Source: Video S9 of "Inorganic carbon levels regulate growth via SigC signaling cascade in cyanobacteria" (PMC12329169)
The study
The authors work with the unicellular cyanobacterium Synechocystis sp. PCC 6803. They compare a control strain (GT-T) with a strain lacking the small omega subunit of RNA polymerase (ΔrpoZ) and derivatives of it, in ambient air and in air with 3% CO2, and ask how growth is adjusted to carbon supply.

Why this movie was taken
It is a drug-treatment comparison for the strain movies. According to the paper, GT-T control cells from an ambient-air culture were given ampicillin (50 μg/ml), an inhibitor of peptidoglycan (cell wall) synthesis. Live cells were imaged by wide-field microscopy with a colour camera, in a chamber at 32°C under constant light (40 μmol photons per m2 per s). No fluorescent marker is described. Single panel; the printed clock runs from 00:00 to 10:00, read as hours:minutes; 301 frames, 30 per hour (one every 2 min). Scale bar 5 μm. The frames carry no strain or drug label; identification rests on the file's caption.

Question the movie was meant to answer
How do individual control cells behave over several hours when cell wall synthesis is inhibited?

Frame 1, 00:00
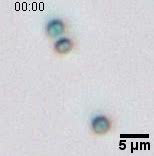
Three Synechocystis cells, each a photosynthetic sphere roughly 3 µm across, start the movie round and intact. Each cell packs thylakoid membranes, with chlorophyll and phycobilisomes, inside a Gram-negative-type envelope: plasma membrane, peptidoglycan layer and outer membrane. Here contrast comes from pigment absorption and refraction, so the movie reports cell shape and pigmentation, not wall synthesis itself.

In this species the peptidoglycan mesh is known to resist turgor. A growing cell must cut the mesh and insert new crosslinked strands, and it builds a septum to divide. Ampicillin acylates the penicillin-binding proteins that make the crosslinks. If cutting continues without repair, the wall should weaken, and the cell may swell, bulge or lyse; a cell that grows slowly may hold out longer. The light keeps photosynthesis supplied, so the cells can in principle keep trying to grow, though ambient CO2 limits their carbon supply.

At time zero no cell shows bulging, lysis or pigment loss. Two cells touch; they are probably daughters of a recent division, but could be chance neighbours, and the blur cannot show whether they still share a septum. Their different interiors may reflect focus height rather than physiology. The third cell stands alone, with no visible constriction.

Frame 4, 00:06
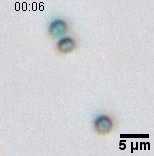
All three cells hold their shape and pigmentation over these six minutes, so their walls still contain turgor: none swells, bulges, constricts or lyses. This says little about whether ampicillin has reached its targets. Untreated Synechocystis control cells double in about 11 to 12 hours at this temperature, light and ambient CO2 (PMC4227741), so a cell would add only about 0.6% to its volume in this time, too little to resolve here. A blocked wall probably shows its weakness only after the cell has cut and stretched more of its existing mesh.

The cells all move by about the same half micrometre in the same direction, which points to stage or chamber drift rather than pilus-driven crawling, in which cells would be expected to move more independently. The touching pair keeps its spacing and orientation. That fits two daughters still attached, but neighbours resting together would look the same over so short a time.

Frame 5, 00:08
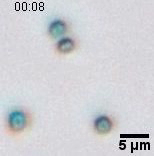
A fourth Synechocystis cell comes into view by arriving, not by division: a complete sphere, about as large as the residents, now sits on ground that was empty two minutes earlier, and no parent cell was there to produce it. Synechocystis has no flagella, so this cell was most likely suspended in the medium and sank, or was carried into view by flow or Brownian motion; a sphere this size should sink roughly ten micrometres or more in two minutes. Crawling on type IV pili from just outside the field is possible, but many glucose-tolerant lines are non-motile, and one frame shows no path.

The newcomer's stronger blue-green tint probably reflects a different focus height, not more phycobilisomes. It has a round, intact outline, and its history before this frame is unseen.

The original three cells keep their size, shape and pigmentation, and the touching pair stays together, so wall failure under ampicillin is still not visible.

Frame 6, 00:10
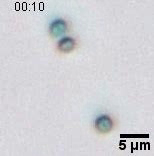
The fourth cell is gone two minutes after it appeared, so it was only passing through and never attached near the others. Lysis under ampicillin is an unlikely explanation: the cell was round and intact in its only frame, and a burst Synechocystis would probably leave a pale ghost or pigmented thylakoid debris, whereas the ground here is clear. Most likely it was suspended and was carried off by flow or by Brownian motion, which could move an unattached 3 µm sphere by several micrometres in two minutes. Pilus-driven crawling cannot be excluded on speed, since the cell needed only about 5 µm to leave the field and motile Synechocystis can cover that in two minutes.

The three resident cells stay put apart from a small shared drift, which suggests that they are held at the surface, unlike the visitor. They keep their round outlines, size and pigmentation, and the pair remains in contact, so their walls still hold turgor.

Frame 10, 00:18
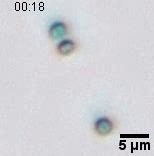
The three resident Synechocystis cells still hold turgor 18 minutes into the movie. None swells, bulges, pinches in or loses pigment, so there is no visible sign yet that ampicillin has weakened a wall. That is still not evidence of resistance: even a cell doubling in about 12 hours would widen by less than 1% over this time, some 20 nm, far below what this blurred image can resolve. A blocked crosslinking step could already be at work without showing.

The pair and the lone cell, about 15 µm apart, shift by nearly the same half micrometre and even share a brief step back along the way. This strengthens the case for stage or chamber movement over pilus-driven crawling. The touching cells keep their orientation and contact, as attached daughters or adhering neighbours would, and no other cell drifts in from the medium.

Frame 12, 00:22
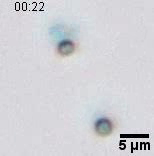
The upper cell of the touching pair abruptly loses its refractile outline: it may have burst. It was round, pigmented and constant in width up to 00:20, with no swelling or bulge, but by 00:22 its dark rim is gone and only a faint, ragged patch of pigment remains in its place, absorbing a little under half as much red light as the cell did. If the wall tore, turgor would expel the cytoplasm within seconds, ending the refractive contrast. The rival reading is that the cell detached, or tipped out of focus on its partner. Tipping this fast is real: in the companion movie of untreated cells of this strain in ambient air, a resting pair swings from nearly upright to flat within two minutes.

Its neighbour keeps its rim, tint and position, with no shift beyond 0.1 µm as its partner changes, so the two were probably already separate compartments, even if they were daughters. The lone cell also stays intact.

If this is lysis, slow failure was too simple an expectation: ampicillin could have exposed a local weak spot, perhaps a new division site. The drug exposure before 00:00 is unknown, and one cell cannot prove the cause.

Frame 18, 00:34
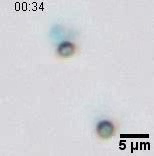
The altered cell leaves a pale ghost that stays in place, so it has not simply floated off. For 12 minutes the residue keeps the same shape beside the surviving neighbour, with one denser pigmented lobe about 3 µm from the neighbour's centre, where the cell used to sit, and one fainter lobe on ground that was clear before. Together they spread over more than 4 µm, wider than one cell. This spread, and the absence of a returning rim, lean toward a torn cell; a cell tipped up on its partner should look closer to it.

The change is mainly a loss of refraction. The shading common to all wavelengths fell by roughly 70% at 00:22, while the extra absorption of red light, the part due to phycobilins and chlorophyll, kept about four fifths of its strength. Free phycobiliproteins would diffuse away within seconds, so if the cell burst, its pigment is probably held in collapsed thylakoids caught in torn envelope. An intact cell out of focus would also keep its pigment, so that alternative remains.

The neighbour and the lone cell keep their rims and tint without swelling or bulging, so their walls still hold.

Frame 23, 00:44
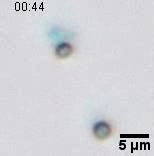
The two surviving Synechocystis cells still contain their turgor, and whatever befell their companion has not spread. Both stay round and pigmented with an intact refractile rim, and neither swells, bulges or constricts. The survivor beside the ghost therefore shows no visible harm 22 minutes after its partner's outline vanished, as expected if each cell has its own closed envelope.

The ghost keeps its two unequal lobes and shifts roughly half a micrometre with both cells, so it is probably stuck to the neighbour or the surface rather than floating free. That persistence fits torn envelope and thylakoid remnants, though a displaced, out-of-focus cell is still possible. The intact lone cell casts a much fainter tint on the same side, enough to account for about a quarter of the ghost's red absorption, so which pigments remain in the ghost should be held loosely.

Ten minutes adds too little growth to reveal whether the survivors' wall synthesis is blocked.

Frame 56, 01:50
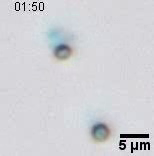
The two surviving Synechocystis cells keep their walls closed against turgor for another 66 minutes, so if the early change was a burst, it did not start rapid, general wall failure. Both stay rounded and about 3 µm wide, with intact refractile rims and unchanged pigmentation, and neither bulges or begins a constriction. At a 12-hour doubling time, growth since the start would widen a cell by only about 0.1 µm, still near the limit of this image. The cells could therefore be growing slowly or arrested; either would limit the wall damage caused by blocked crosslinking.

The ghost remains beside the survivor 88 minutes after the change and never regains a rim, which argues against a brief loss of focus. In the last ten minutes both of its lobes look slightly paler, by about 7%. Loose membrane or pigment may be slowly dispersing or bleaching, but a small focus change could do the same. The ghost keeps its place relative to the survivor through a slight shared drift, so it is probably stuck to it or to the surface.

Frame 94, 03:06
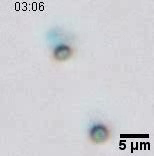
Both surviving Synechocystis cells keep turgor inside a closed wall for another 76 minutes, with no swelling, bulging, constriction or loss of their refractile rims. By now a cell doubling every 12 hours would be about 0.2 µm wider than at the start. Neither cell shows a clear increase, but the blurred rim makes that only a weak hint of slow or arrested growth. If they are barely growing, they would probably cut little of their existing mesh, so blocked crosslinking could leave it strong enough for hours. A low effective drug dose would look the same. The lone cell's interior becomes a little greener over the last 40 minutes or so, and the other survivor shifts slightly the same way, so a slow focus change is at least as likely as added pigment.

The ghost keeps both lobes beside the survivor, nearly three hours after the change. It has not regained the strength it lost by 01:50, and stays about 6% paler than at first, so slow loss of pigment or membrane remains possible. It is still anchored, with no abrupt breakdown.

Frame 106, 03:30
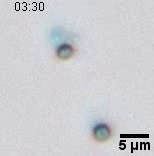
Both surviving Synechocystis cells still hold turgor at 03:30, more than three hours after their companion lost its outline. Neither swells, bulges, constricts or loses its refractile rim. Another 24 minutes would widen a cell doubling every 12 hours by only about 0.02 µm, so this interval cannot separate slow growth from arrest. It adds only that any weakening of the wall has not reached the point of failure.

The lone cell's interior keeps its deeper green to blue-green tint through the interval. The other survivor's interior has deepened less, but also since about 02:00, so a shared focus change is a simple explanation. New phycobilisomes cannot be excluded, since cells usually remodel their pigments over hours and this change has taken more than one.

The ghost keeps its two lobes, now about a tenth paler than at first, and moves with both cells by about half a micrometre, as anchored remains would under stage drift.

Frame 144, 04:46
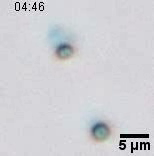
Both surviving Synechocystis cells keep their turgor contained for another 76 minutes, and neither swells, bulges, constricts or bursts. By now a cell doubling every 12 hours should be about 0.3 µm wider than at 00:00, close to a detectable change. The cell beside the ghost shows no such gain. The lone cell looks at most marginally broader than at 03:30, within the blur of its rim. Slow or arrested growth is therefore somewhat better supported, and would probably spare the wall by limiting mesh cutting, but an ineffective drug dose is still possible.

The lone cell shows a small dark spot near its centre for much of the second half of the interval, without a clear moment of onset. A carboxysome or storage granule could lie there, but a slight focus change through a spherical cell is the simpler explanation.

The ghost keeps its two lobes beside the survivor more than four hours after it formed, but it has slowly lost nearly a fifth of its red absorption, while the lone cell has lost none. That fits remains that bleach or shed pigment while staying anchored; a slow focus drift could contribute.

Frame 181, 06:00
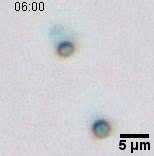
Both surviving Synechocystis cells hold turgor through six hours, with rounded outlines, intact refractile rims and no bulge or constriction. A cell doubling every 12 hours should now be nearly 0.4 µm wider than at the start, which should be close to visible even through this blur, yet both stay near 3 µm. This favours very slow growth or arrest over steady expansion. Cells that barely enlarge probably cut little peptidoglycan, so ampicillin could block new crosslinks without yet opening the old mesh. Ambient CO2 alone is an unlikely reason: untreated cells of this strain enlarge clearly by six hours in the companion ambient-air movie, and control cultures double in about 11 hours (PMC4227741). Stress particular to this chamber is still possible.

The survivor beside the ghost loses some of its green interior tint around 04:50 to 04:58 and then regains it. So brief a dip suggests focus rather than pigment loss. The lone cell's central dark spot varies in clarity, so it remains weak evidence for an internal body.

The ghost stays anchored beside its neighbour, about a fifth weaker than when it formed; the fading is slow and exceeds its moment-to-moment fluctuation.

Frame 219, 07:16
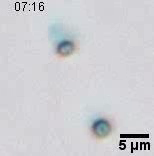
Both surviving Synechocystis cells continue to hold turgor, and still neither enlarges measurably. By 07:16 a cell doubling every 12 hours should be about 0.45 µm wider than at the start, yet the lone cell stays near 3.2 µm and the survivor beside the ghost near 2.9 µm, with no constriction or bulge. This strengthens the case for very slow growth or arrest. Untreated cells of this strain keep enlarging over the same hours in ambient air, so the drug is the likelier restraint, but blocking crosslinks does not by itself stop a cell from cutting and stretching its mesh. The cells may therefore also turn down wall cutting, or an unseen stress may be holding it low.

The survivor beside the ghost has a slightly oval outline and a paler centre at 07:16, but it has been slightly oval for hours, so this is no sign of a weakening wall. The lone cell's central spot recurs through most of the interval, which makes a steady optical effect or an internal body likelier than noise. The ghost remains anchored and continues to fade slowly, now to about three quarters of its first strength.

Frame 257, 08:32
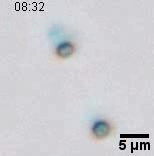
Both surviving Synechocystis cells keep their walls closed against turgor for another 76 minutes, and neither grows measurably, constricts, bulges or bursts. A 12-hour doubling time would by now have added about 0.5 µm to each cell's width, yet the lone cell is still about 3.1 to 3.2 µm wide. In sensitive bacteria such as *E. coli*, β-lactams lyse populations more slowly as growth slows (PMC10333910), so very slow growth could also explain survival here. Without measured wall synthesis, this remains a guess.

The lone cell shows no sign of the progressive phycobilisome loss known from nitrogen-starved cells. Its absorption of red light has instead risen by about a fifth over several hours, then drops within minutes around 08:30. A drop that quick points to focus, so the rise may be partly optical too. The cell probably keeps its photosynthetic apparatus while enlarging little, although colour alone does not show activity.

The survivor beside the ghost is still slightly oval, about 15% longer than wide, as it has been for hours and without a furrow, so this is not evidence of division. The ghost remains anchored and has lost about 30% of its red absorption since it formed, a slow fading that the survivors do not share.

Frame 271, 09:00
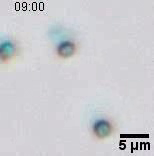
A suspended Synechocystis cell or cells now pass by the residents. One or two pigmented bodies press into the field's edge beside the clock from about 08:54, and at 08:58 one is still there; by 09:00 that spot is empty and an intact-looking cell lies at another edge, about 10 µm away. They could be one traveller or different ones, but none came from division, since no resident has budded or shrunk. If it was one cell, it covered that distance within two minutes. Brownian motion carries an unattached 3 µm sphere several micrometres in that time, so it could nearly suffice, and flow could easily add the rest; this is fast for pili. The stronger blue-green tint is probably focus height again.

The contrast supports firm attachment of the two survivors, which hold position to within a slight shared drift. Both keep rimmed, pigmented outlines without bulge or constriction, so turgor remains contained at nine hours. The ghost stays anchored; its denser lobe looks more diffuse, in line with its slow fading.

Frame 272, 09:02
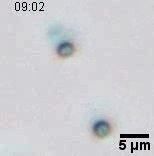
The visiting Synechocystis cell leaves within two minutes, so it had not attached firmly. It was intact and partly cut off by the field's edge at 09:00, and by 09:02 that ground is clear. It needed only 2 to 3 µm to leave the view, well within the reach of Brownian motion for an unattached cell, though flow or pilus-driven movement could also have carried it. Lysis is unlikely, because no pigmented remnant stays behind. A faint blue-green haze near another edge could be a cell just outside the field or out of focus, but one frame cannot link it to this traveller.

That clean departure contrasts with the ghost, which remains beside its neighbour and again shows a more distinct denser lobe. The comparison adds modest support for real, anchored remains rather than a false residue.

Both survivors stay round, rimmed and pigmented, so their walls still contain turgor; two minutes is too short to reveal any growth.

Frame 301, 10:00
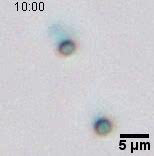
Both surviving *Synechocystis* cells end the movie with turgor contained, rimmed at about 2.9 and 3.1 µm, with no furrow or bulge. A 12-hour doubling time would have added about 0.6 µm in ten hours, so their growth is very slow or arrested. Neither divides. In the companion ambient-air movie, an untreated pair of this strain gains about 60% in projected area and becomes four cells in about the same time, so scarce carbon alone is an unlikely cause and ampicillin a likely one. Low wall turnover would leave the old mesh strong despite the drug, though stress particular to this chamber is not excluded.

The ghost remains beside its neighbour, still blue-green after more than nine hours but about 30% weaker in red absorption. Its spread beyond the old cell outline, its unchanged distance from the partner and this fading lean toward a broken cell. Its lasting pigment pulls the other way, since phycobilisomes are known to detach and fall apart when thylakoids are diluted into low-salt medium; an intact partner tipped out of focus is therefore still possible. One cell's possible lysis, with two lasting survivors, is the most these cells show.

The faint haze at the field's edge is gone by 09:04, as expected of something unattached.

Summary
*Synechocystis* grows by cutting its turgor-bearing peptidoglycan mesh and inserting new crosslinked strands, the step ampicillin blocks. Blocked crosslinking should lead to bulging or lysis only as far as a cell keeps cutting its mesh. Three resident cells start rounded, rimmed and pigmented: a touching pair and a lone cell. Between 00:20 and 00:22 one member of the pair abruptly loses its refractile rim, without visible swelling. A blue-green, two-lobed residue stays beside its partner to 10:00 and slowly loses about 30% of its red absorption. Its spread, position and fading lean toward a burst cell, but its lasting pigment also fits a cell tipped out of focus; the movie cannot decide. The other two cells remain about 2.9 and 3.1 µm wide and show no bulge, furrow or lasting pigment loss. A 12-hour doubling time would have widened them by about 0.6 µm, so they grew very slowly or not at all. Low wall turnover probably kept their old mesh strong. Unattached cells pass by at 00:08 and around 08:54–09:00.

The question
The movie answers partly. Two of three resident cells persist for ten hours in ampicillin without measurable enlargement, division or visible wall failure; 00:00, 03:06, 07:16 and 10:00 show this. In the companion movie of the same strain in ambient air without the drug, a pair gains about 60% in projected area and becomes four cells in about ten hours, and control cultures double in about 11 hours (PMC4227741). Scarce carbon alone is therefore unlikely to explain the standstill, and an effect of ampicillin on growth and division is the likeliest cause. It is not proven: the untreated cells are in a separate recording, exposure before 00:00 is unknown, and wall synthesis is unmeasured. The third cell changes abruptly between 00:20 and 00:22, but whether it lysed is unresolved, so lysis cannot be given as the typical response. Three cells are too few to give a survival rate.

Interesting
First, one cell of a touching pair changes within two minutes while its partner does not move. If it lysed, a division site or older wall may have been a local weak spot. I have only modest confidence in lysis, because an untreated pair also tips over within two minutes in the companion movie; z-stacks with a membrane-impermeant DNA dye would separate rupture from defocus, and a labelled septum would test the division-site idea.

Second, two cells neither enlarge nor visibly fail over ten hours. Restrained mesh cutting could explain this tolerance; in other bacteria, β-lactam lysis slows in step with growth (PMC10333910). The lack of measurable growth is fairly certain, the mechanism a guess. Fluorescent D-amino acids, with untreated cells and 3% CO2 in parallel, would test it; washing out the drug would show whether the cells can regrow.

Third, residents hold their places apart from shared drift, while visitors leave within minutes. Surface adhesion, perhaps through pili or extracellular polymers, may differ between cells. Firm holding is likely, its mechanism unknown; pilus and polysaccharide mutants under controlled flow would test it.

